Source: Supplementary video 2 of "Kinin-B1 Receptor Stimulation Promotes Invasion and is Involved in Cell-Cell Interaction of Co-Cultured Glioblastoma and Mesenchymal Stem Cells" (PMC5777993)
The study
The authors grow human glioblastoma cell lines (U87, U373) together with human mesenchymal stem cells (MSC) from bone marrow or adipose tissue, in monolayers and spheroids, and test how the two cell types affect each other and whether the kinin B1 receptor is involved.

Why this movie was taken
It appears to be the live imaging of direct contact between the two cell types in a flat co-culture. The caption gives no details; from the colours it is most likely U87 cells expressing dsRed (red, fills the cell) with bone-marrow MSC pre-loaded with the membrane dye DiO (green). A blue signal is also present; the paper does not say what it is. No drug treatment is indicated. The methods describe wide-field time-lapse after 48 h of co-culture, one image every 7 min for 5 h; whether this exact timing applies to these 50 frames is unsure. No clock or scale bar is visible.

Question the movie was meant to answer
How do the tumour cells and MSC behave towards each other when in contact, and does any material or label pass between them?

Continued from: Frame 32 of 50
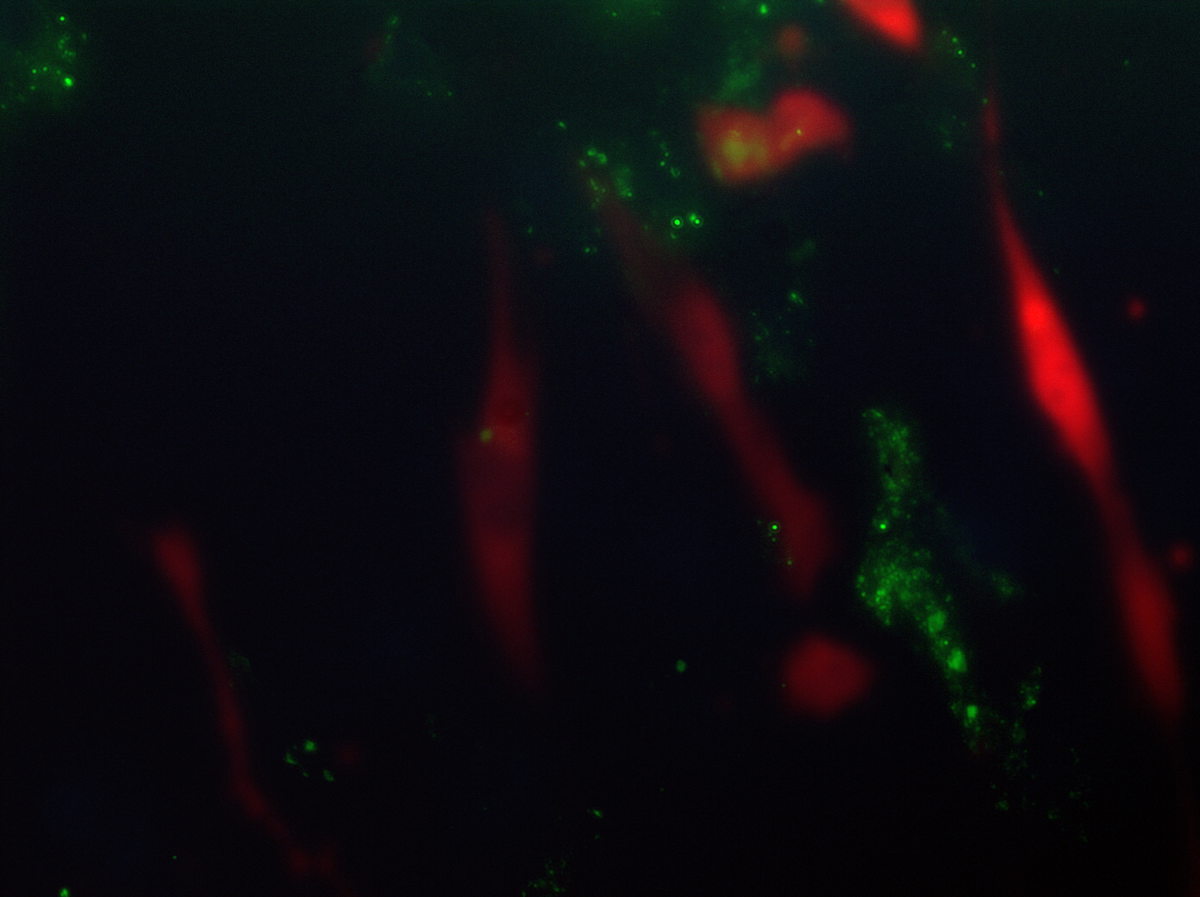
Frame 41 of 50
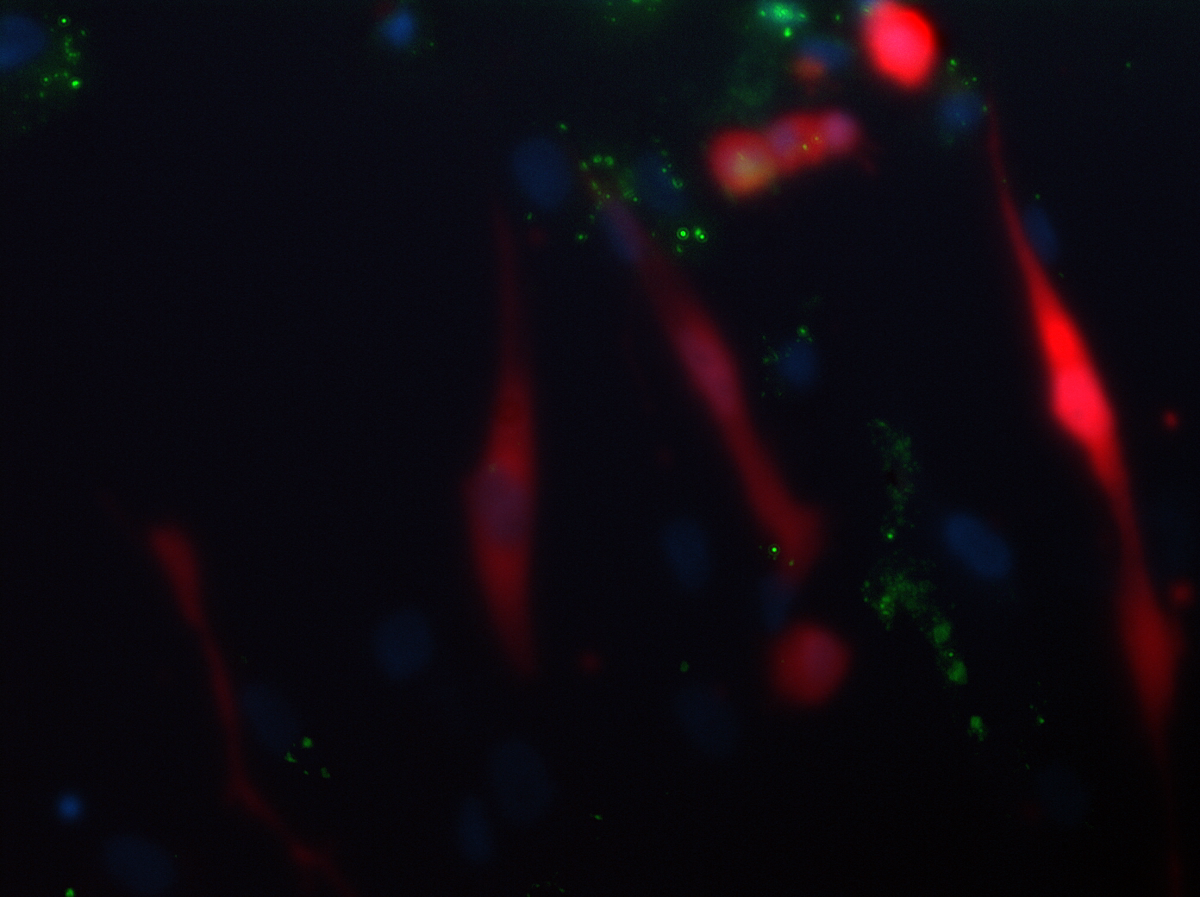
The tumour cells are still contracting, while the large MSC has settled after its recoil. The tumour cell at the upper edge shortens progressively into a ball, and the compact cell near the large MSC's lower end also becomes nearly round. Both fit mitotic rounding, detachment or light stress; no condensed chromosomes are resolved. The central cell narrows, its dsRed growing brighter as its outline and nucleus shrink, which fits thickening by contraction. The strongly dsRed-positive cell shifts its nucleus downward while its thin upper process remains, suggesting the nucleus is moved along the cell by traction or contraction. Ahead of it, a swelling without a distinct nucleus lies in the lower process.

The large MSC's vesicle strand stays roughly where the recoil left it, with the nucleus beside it. That favours one release of tension over sustained retreat.

The nuclear stain shows many nuclei without clear DiO or dsRed, several where DiO-labelled MSC lay before the dye faded.

The compact upper mass becomes three-lobed with a nucleus in each lobe, which favours a cell cluster. DiO overlies one lobe, and two puncta sit between the other two nuclei, strengthening association but not proving uptake. The central cell's DiO body, at the nuclear margin, has nearly faded. No MSC clearly gains dsRed.

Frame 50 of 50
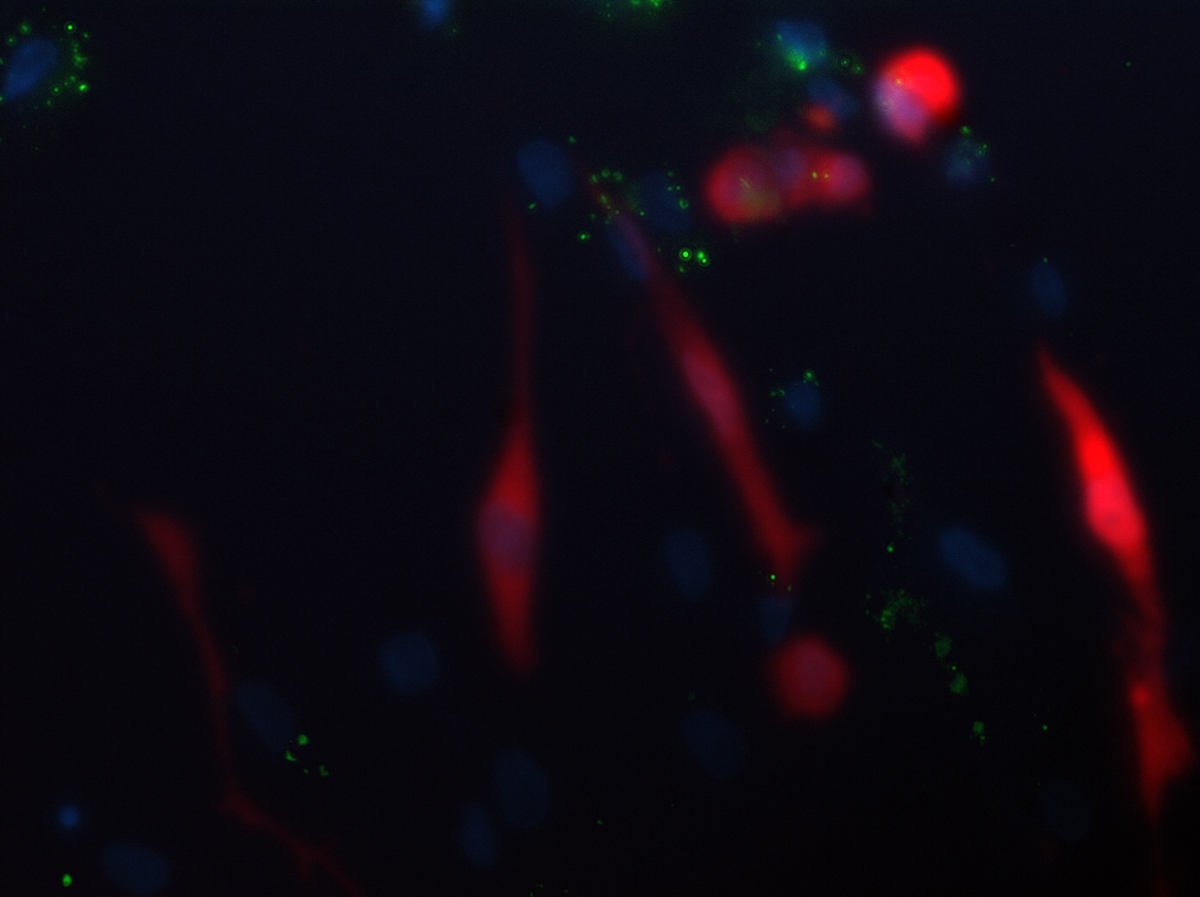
The strongly dsRed-positive tumour cell completes a migration-like step by releasing its rear. Its nucleus first advances about one and a half nuclear lengths while the upper process stretches and thins; the process then withdraws mainly over the last two intervals, leaving a short, tapered end. Actomyosin tension probably recoiled as trailing adhesions failed. A ragged swelling without a distinct nucleus brightens ahead; a dilated leading process before nuclear advance and myosin-driven rear contraction is described for infiltrating glioma cells [PMC5293275].

The MSC nucleus flanking the process travels the same way, about half as far, and another nucleus near the process's upper part follows in the last intervals, both well beyond the slow drift of most other nuclei. These neighbours were probably pulled along, or contracted too. The large MSC barely moves.

The rounded tumour cell near the top shows an off-centre, apparently intact nucleus, making mitotic rounding less likely than contraction or detachment.

In the compact mass, nuclear stain still lies in all three lobes. DiO puncta stay between the middle and right nuclei as the mass moves, so they are firmly associated, but uptake remains unproven, and no MSC clearly gains dsRed.

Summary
Glioblastoma cells and MSC share a surface here, each exerting traction through its own adhesions. DiO marks MSC membrane, mostly in perinuclear vesicles, probably endosomes and lysosomes; dsRed marks tumour cytoplasm. Time is given in frames: at the uncertain 7 min interval, 50 frames span about 5.7 h.

Through frame 5 the cells stay settled while vesicles shuffle inside the MSC. DiO then fades across the culture while dsRed persists, which fits bleaching. Blue-channel ovals, consistent with stained nuclei, appear from about frame 8 in both cell types and brighten steadily. Tumour cells remodel more: an upper dsRed mass, probably a cluster of three cells, compacts by frame 13, and neighbouring cells retract from one another by frame 25.

The large MSC holds on until about frame 30, then recoils, mostly within one interval, and settles. A compact tumour cell near its lower end rounds up over about frames 30–35. By frame 41 the upper-edge tumour cell rounds up. From about frame 41 to 50 the strongly dsRed-positive cell advances its nucleus and then withdraws its rear.

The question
The movie answers partly. On behaviour, coupling differs between neighbours. The large MSC's recoil (frames 30–32) did not drag its strongly dsRed-positive neighbour, and that neighbour's rear release did not clearly displace the large MSC. But the MSC nucleus flanking the trailing process moved with it (frames 41–50), about half as far as the tumour nucleus, so some tumour–MSC pairs may be mechanically linked.

On transfer, DiO stays with tumour cells as they move. A body travels with the central cell's nucleus, near its upper margin (frames 1–41), and clusters and puncta stay with the compact upper mass (frames 13–50). This favours firm association and possibly uptake, but wide-field imaging cannot separate inside from on top, and DiO can pass between cocultured cells without fusion [PMC4175751]. No MSC clearly gains dsRed, though weak transfer could be missed.

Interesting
First, the large MSC's recoil is abrupt, with only a slight dip beforehand. No change in illumination is evident at that moment, since the nuclear stain rises gradually, so spontaneous adhesion failure is likely, but accumulated light stress is possible. Repeating at lower light dose, with and without a myosin inhibitor, would separate these. Confidence is high in the recoil, low in the cause.

Second, the central cell's DiO body keeps beside the nucleus while both move down the cell. It could be an internalised MSC fragment in a perinuclear compartment or one held on the surface. Confidence is high in the co-movement, low in uptake. Confocal stacks, a dye that quenches external DiO and microtubule disruption would test this.

Third, tumour cells contract in different ways: the strongly dsRed-positive cell takes a nucleus-first step and the upper-edge cell rounds with an apparently intact nucleus, while the central cell narrows and its nucleus shrinks. Tumour cells also round in the companion movie, so this could be contact, normal behaviour or light and stain stress. Confidence is high in the shapes, low in the cause. Adhesion and death reporters, compared with tumour cells cultured alone, unstained and at lower light doses, would test whether MSC contact matters.

